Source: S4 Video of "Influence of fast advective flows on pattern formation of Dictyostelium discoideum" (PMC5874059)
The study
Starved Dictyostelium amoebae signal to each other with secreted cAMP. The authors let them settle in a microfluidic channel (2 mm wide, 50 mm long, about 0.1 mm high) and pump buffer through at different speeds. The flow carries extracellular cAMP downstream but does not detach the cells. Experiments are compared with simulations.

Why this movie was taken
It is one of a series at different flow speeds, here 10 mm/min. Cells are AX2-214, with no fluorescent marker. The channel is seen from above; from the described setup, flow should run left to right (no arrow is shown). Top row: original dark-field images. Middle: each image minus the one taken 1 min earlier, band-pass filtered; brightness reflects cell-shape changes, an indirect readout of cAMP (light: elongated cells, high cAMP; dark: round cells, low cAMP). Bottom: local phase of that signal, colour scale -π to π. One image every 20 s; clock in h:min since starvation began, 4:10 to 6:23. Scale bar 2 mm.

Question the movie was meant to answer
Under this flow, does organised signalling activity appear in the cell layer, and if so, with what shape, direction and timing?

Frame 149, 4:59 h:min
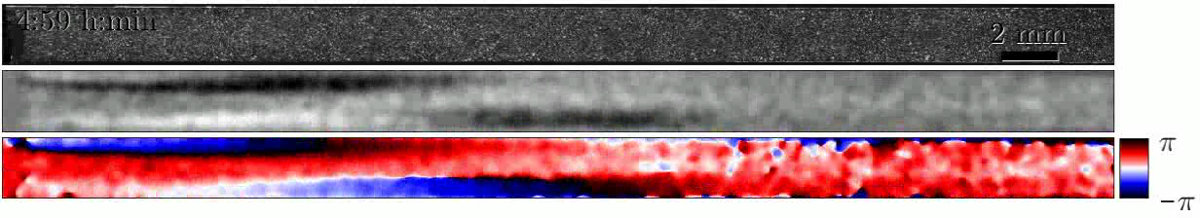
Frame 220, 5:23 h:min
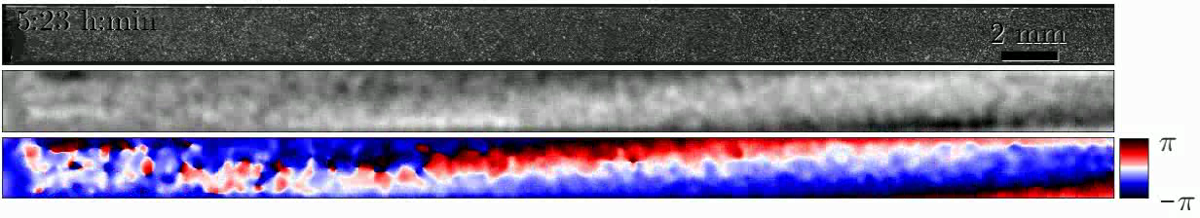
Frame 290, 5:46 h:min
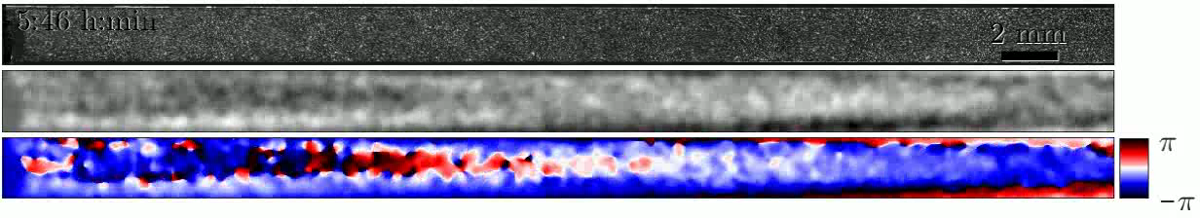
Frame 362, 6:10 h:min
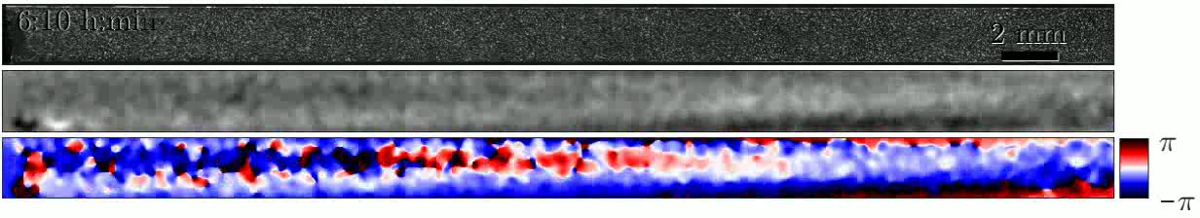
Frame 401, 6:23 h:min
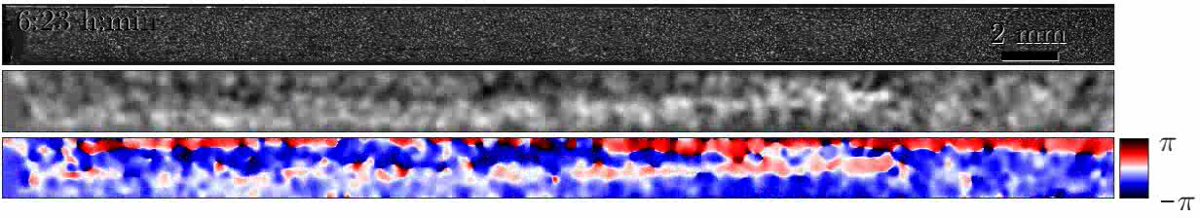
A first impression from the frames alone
Discrete round sources appear at the inlet, one apparently at the same spot 11 min later. At 6:00 (frame 332) two small round groups of rounding cells stand apart near the inlet, each with a distinct local phase. At 6:11 (frame 366) a round phase spot again lies about 1 mm from the inlet at nearly the same crosswise position. Usually each source is smeared into a streak, so these moments may show the initiating cells nearly unstretched. Recurrence at one spot suggests a fixed pacemaker cluster, or a fixed slow-flow pocket such as an inlet recirculation zone that retains cAMP. The second spot shows that more than one group can fire in the same pulse.

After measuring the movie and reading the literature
Late signalling pulses settle on one starting place
In one experiment with starving amoebae under fast flow, the place where signalling pulses begin near the inlet first wandered across the channel and after about 5 h 30 min settled in one narrow zone, where four consecutive pulses around 6 h began as a compact spot.

Starved Dictyostelium cells relay cAMP pulses about every six minutes. At 10 mm/min a signal should be swept downstream, and the published pictures show long streaks. The question was whether two round spots near the inlet at 6:00, one seen again at 6:11, reveal the initiating cells.

What cannot be tested comes first. The movie has no flow map or cAMP reporter, clock text hides cell density under the spot, and the patch was never removed. The cause is therefore untested. The settling described below also failed to repeat in the two comparable experiments, S3 and S5 (0 of 2).

The spots are real. At frames 330-334 two compact groups round up about 0.5 and 3 mm inside the cell layer, and the first returns at frames 365-369. A text test was negative, and debris on the lower wall is separate.

The return at 6:11 is not the next pulse; the same place also fires at 6:06. Of nine pulses after 5:36, four consecutive ones, about 6:00 to 6:17, begin as a compact spot, and the first-site window is earliest across the inlet in six. In two others the adjoining window is ahead by under one frame, and the last is unresolved. Earlier start positions scatter over the width (17 sites, SD 0.55 mm); later ones stay in a narrow zone (nine sites, SD 0.12 mm). Scanning for the split gives p 0.0008, although two of the nine late sites do not match a pulse crossing. The first-firing zone is a streak until about frame 313 and compact from 331.

A fixed patch of more excitable, denser or more developed cells fits best. A flow pocket present from the start should have acted earlier, and inertial recirculation is implausible at this scale (inference); a slow zone at the reservoir lip, or an edge effect of fresh buffer, remains possible.

The second spot is weaker. It fires 0.4-2.5 frames after the first but before the cells between, and leads at nearly the same place in four of the last five clear pulses, not at 349 or in the three before 312. Most profile correlations were not above chance. Since advected signal takes about 15 s to arrive, a responsive patch triggered by the first explains it as well as independent firing.

The paper reports inlet origin and simulates advanced upstream patches. Figures viewed do not map start sites. A later simulation gives stable centres at dense places. This is a single-recording instance of a known kind.

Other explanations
1) Slow-flow or recirculation pocket retaining cAMP, about 15%. For: site is fixed and at the inlet. Against: a pocket present from the start should have acted before 5:30; Reynolds number about 0.02 makes inertial recirculation unlikely (inference); the second spot is 2.5 mm into the channel. A geometric slow zone at the reservoir lip is not excluded; flow was not measured.
2) Fresh-buffer edge effect alone (little phosphodiesterase upstream, the authors' idea), about 15%. For: always upstream, and favours the edge. Against: does not by itself choose one crosswise zone or a time of onset.
3) Clock text, debris or filter artefact, about 3%. Against: recurs with the pulse period, spreads, precedes channel-wide waves; text test negative.
4) Chance: unlikely for the late zone in this movie (p 0.0008), but it is one of three movies tested. For the second spot, whole-profile correlation beats a shift null only for 331 versus 365 (r 0.25, 2% of shifts as high), not 331 versus 384 (15%), 365 versus 384 (79%), 331 versus 349 (64%) or 312 versus 331 (29%).

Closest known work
PMC5874059 (source, opened): nearest. Same movie, inlet origin, advanced upstream patches as sources in simulation. What is left: the pulse-by-pulse settling of the start zone after about 5:30, the compact starts near 6 h, and the second early-firing spot, all in one recording.
PMC6408547 (opened in passages; Vidal-Henriquez and Gholami 2019): simulated stable target centres at places of higher cell density. Same idea of a fixed patch as pacemaker; the passages found mention flow chambers only for degradation rate and describe no inlet patch under flow.
PMC10865387 and PMC6478855 (abstract openings only, not opened): roughly 6 min waves from aggregation centres, no flow mentioned.
The 2017 Chaos paper on boundary-driven oscillations, cited by both, was not in the search results and was not read.

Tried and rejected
First locking test: hand-reduced early list and two hand-entered late values; replaced by an all-minima, split-scanned test. The same test in S5 and S3 was negative. My earlier statement that the patch led eight or nine consecutive pulses is narrowed to 6 of 9. Per-pulse arrival maps with wide windows picked phase noise, and tightened ones still gave false early patches. An automatic isolated-blob detector returned 823 blobs in the main movie and was not used. A general fixed map of hot patches was not established. Cell density under the spot could not be judged. The claim that the spot lies toward the wall that led at 4:39 was not established; it is in the upper half, about 0.75 mm from the upper wall. S14 could not be matched to this experiment.

